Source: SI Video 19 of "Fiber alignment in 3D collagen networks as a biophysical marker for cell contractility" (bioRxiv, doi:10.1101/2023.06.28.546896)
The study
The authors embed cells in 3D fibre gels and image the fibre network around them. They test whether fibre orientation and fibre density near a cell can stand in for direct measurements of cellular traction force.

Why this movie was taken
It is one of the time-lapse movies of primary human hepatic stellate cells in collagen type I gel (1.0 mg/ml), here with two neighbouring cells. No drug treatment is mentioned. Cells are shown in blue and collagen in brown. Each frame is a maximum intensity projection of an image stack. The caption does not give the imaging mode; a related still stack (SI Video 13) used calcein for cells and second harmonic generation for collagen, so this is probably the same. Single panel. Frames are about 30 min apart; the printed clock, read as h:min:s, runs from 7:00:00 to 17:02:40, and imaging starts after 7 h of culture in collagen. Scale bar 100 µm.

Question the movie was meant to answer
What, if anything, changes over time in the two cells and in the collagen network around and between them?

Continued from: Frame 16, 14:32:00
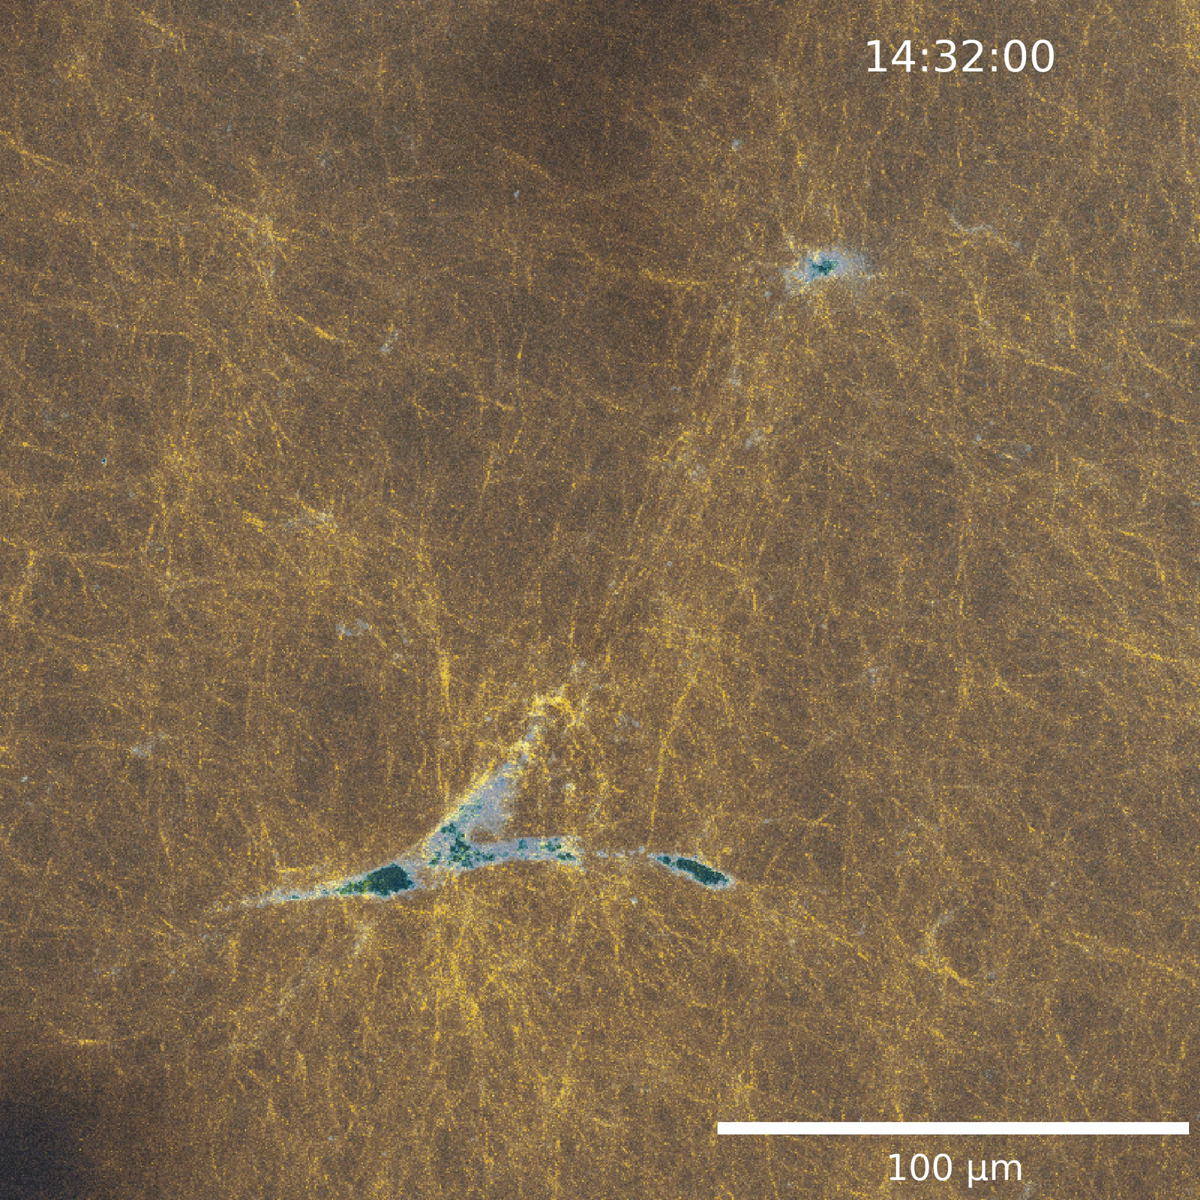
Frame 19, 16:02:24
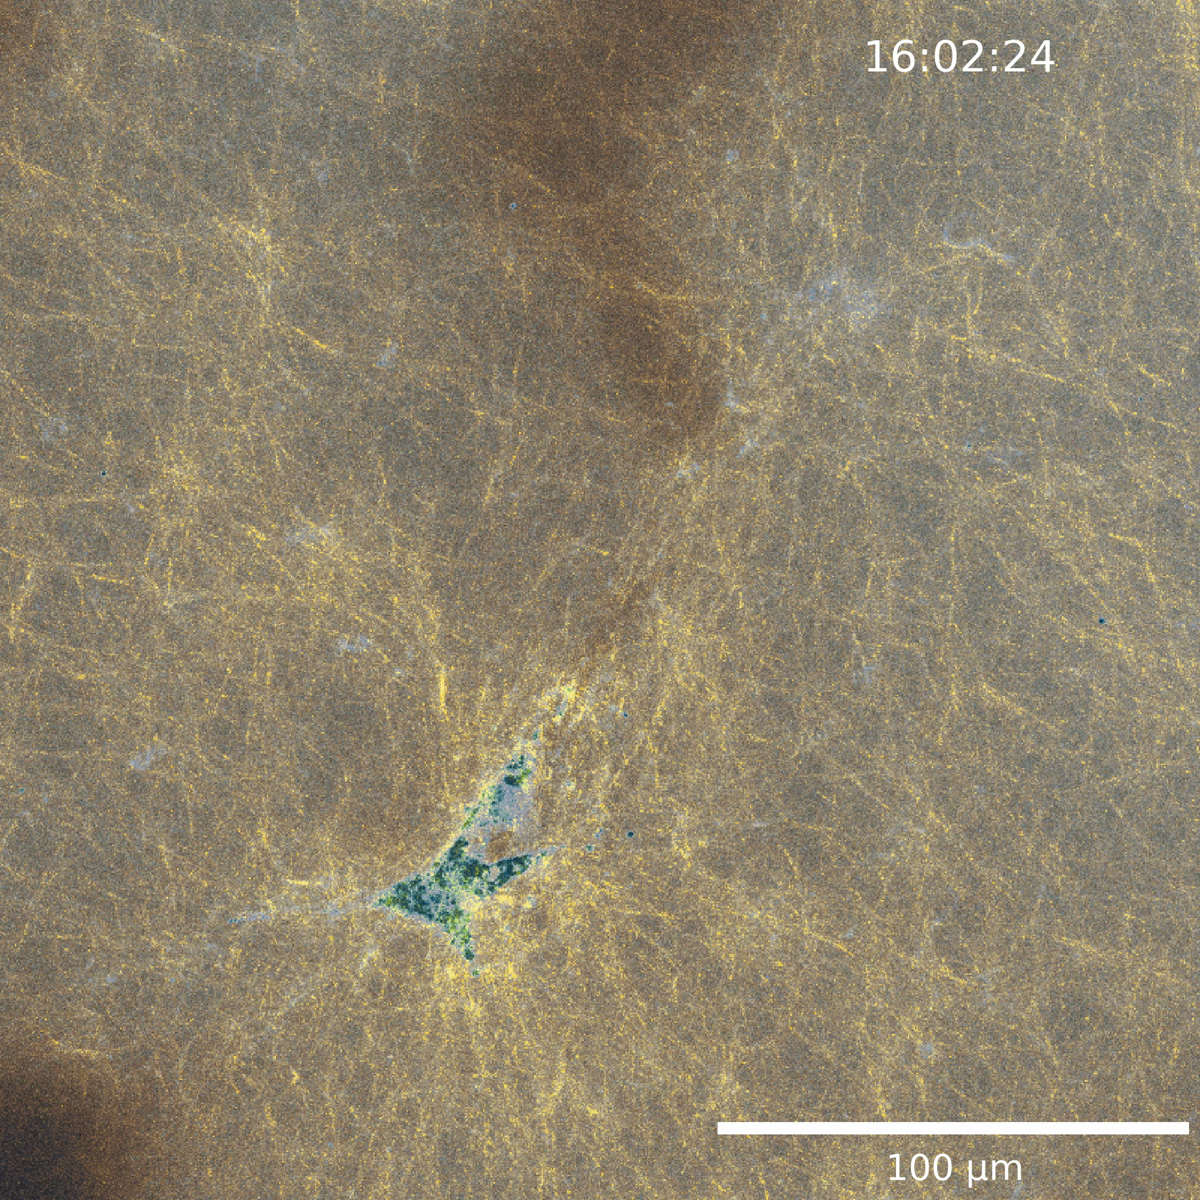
The larger stellate cell is gathering its far-flung limbs back into one compact, multi-armed body. The outlying body was still connected, so my partial-detachment idea now looks wrong: it draws inward, merges with the thick process by 15:32, then the whole limb withdraws about 25 µm by 16:02, leaving specks on its path. The accelerating recoil suggests actomyosin contraction outcompeting failing distal adhesions. The old-track arm also collapses to a blunt corner with a faint trail.

Recovered cytoplasm probably feeds new anchors. A bump at 15:02 becomes a process about 15 µm long by 15:32, entering the dense lower fan abandoned earlier, while the arm toward the neighbour refills beneath its collagen cap. Both reuse previously remodelled matrix.

The neighbour narrows to a rod, then leaves only faint haze by 16:02; death, dye loss or leaving the imaged depth could explain this. The band fades most at the neighbour's end, while its end beside the larger cell keeps most of its bright fibres. That would fit fibres slackening where one of two pulling cells weakens, but background in the cell channel rises unevenly here and hides some collagen, so local relaxation is only probable.

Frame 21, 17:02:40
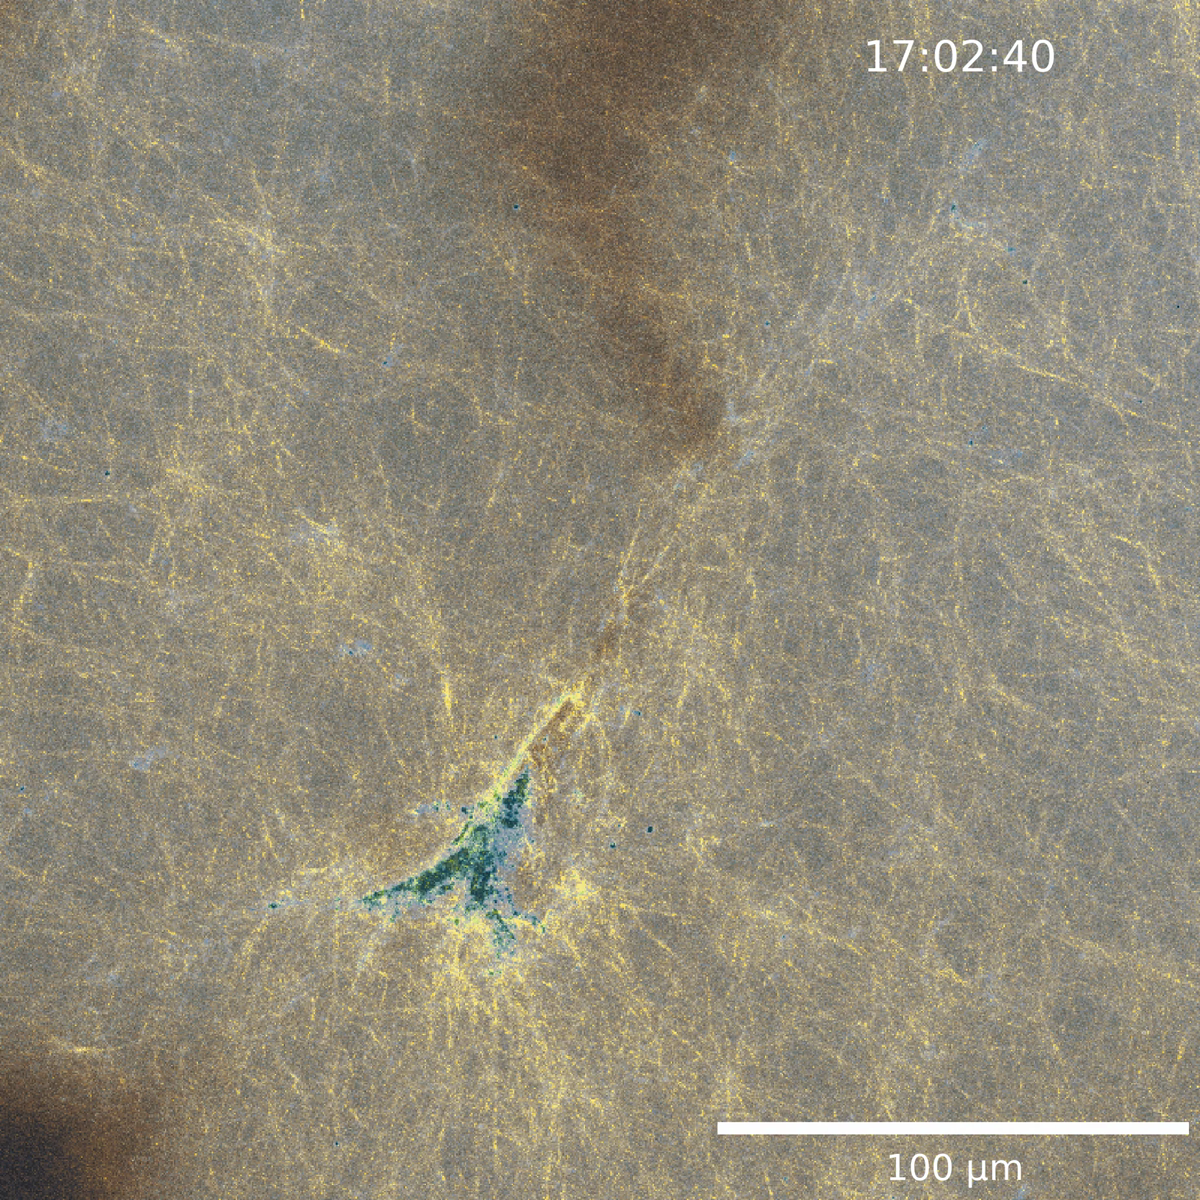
The larger stellate cell again trades anchors, and collagen between its flank and the cap tightens into a line. By 16:32 it has fully withdrawn the limb on its opposite side and nearly all of its lower process, becoming a spindle whose upper arm extends a few micrometres toward the collagen cap. By 17:02 that arm has drawn back roughly 7 µm, while a forked process re-enters the lower fan and a small side projection appears.

Collagen that sheathed one side of the arm consolidates into a straight strand, about 25 µm long, joining the cap to the cell's flank beside a fibre-poor channel, probably the space the arm had occupied. Actomyosin pull through retained attachments would straighten fibres this way. Collagen also brightens beside the new fork.

The neighbour's haze is now lost, its fate unresolved. A few thin strands just beyond the cap look sharper, but the band toward the neighbour's former place barely stands out, so tension is probably kept mainly at the larger cell's end, although uneven background may hide more fibres. Across the movie, protrusions turn over within an hour or so, whereas packed collagen lingers for hours and then partly fades: the old arm's track has lost at least half of its peak contrast. Alignment may therefore record recent as well as current traction.

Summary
Stellate cells generally grip collagen through integrin adhesions and pull with actomyosin, gathering and aligning fibres. Here two primary human hepatic stellate cells start about 140 µm apart, with a diffuse collagen band already between them at 7:00. The larger cell keeps remaking its anchors. It withdraws its first arms by 8:30, re-extends one by 9:30, and is mainly two-ended by 11:31. By 13:01 it has a thick arm, about 33 µm long, reaching toward its neighbour's side. By 14:32 its cell signal has split between the main body and a compact outlying body, which rejoins it by 15:32. It ends compact, with short processes. Individual protrusions often turn over within an hour or so, while dense collagen lingers for hours at abandoned sites before partly fading. The neighbour loses its projections, dims from 13:31 and is undetectable by 17:02. As it fades, the band loses contrast most at its end. Beside the larger cell, collagen has by then condensed into a straight strand, with a few thin strands beyond the cap.

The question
The movie answers partly. Both cells change: the larger remodels repeatedly and the neighbour shrinks, then disappears from view. The dense collagen follows the larger cell: it builds along the broad arm's track by 8:30 and below the lobe by 12:01, and declines where the cell has left, roughly halving along the old track by the end. The band is present at 7:00, is strongest near the neighbour around 9:30 to 10:00, then weakens there, most clearly from about 13:30 as the neighbour dims, while its end near the larger cell changes less. Collagen therefore changes, but more slowly than cell shape. The timing fits both cells having pulled on the band, but does not prove it: the band was already there at 7:00, its brightness did not consistently follow the neighbour's projections, and late, uneven background lowers contrast. Without force measurements or a relaxation step, alignment cannot be equated with current traction.

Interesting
1. The larger cell re-enters collagen it had remodelled and left: the old-track arm at 9:30, the lower fan at 15:32 and 17:02. Aligned fibres may act as a local memory guiding protrusion; in fibrosarcoma cells, self-made fibre alignment does reinforce migration direction (PMC8956187). Moderately sure, since dense regions also cover much of its surroundings. Test: align patches artificially, or score new protrusions against local fibre maps.

2. The larger cell apparently moves a compact mass of cytoplasm out along a thin limb, then recovers it (13:01 to 16:02). It could be contraction-driven flow, or an attempt to migrate that failed. Fairly sure of the movement, unsure of cause or whether the nucleus took part. Test: nuclear and myosin reporters, with and without blebbistatin.

3. The band weakens at the neighbour's end but does not vanish at once; a companion 3D rendering that appears to show the same pair (SI Video 17) still shows a narrower band at 20:03, with only specks of neighbour signal. Between breast cancer cells, collagen bundles partly survive removal of traction (PMC5635002), so this could be permanent deformation, or tension held by the larger cell or by an unseen live neighbour. Unsure. Test: a constitutive cell label, a death dye and deeper stacks, then cytochalasin or lysis to measure fibre recoil.

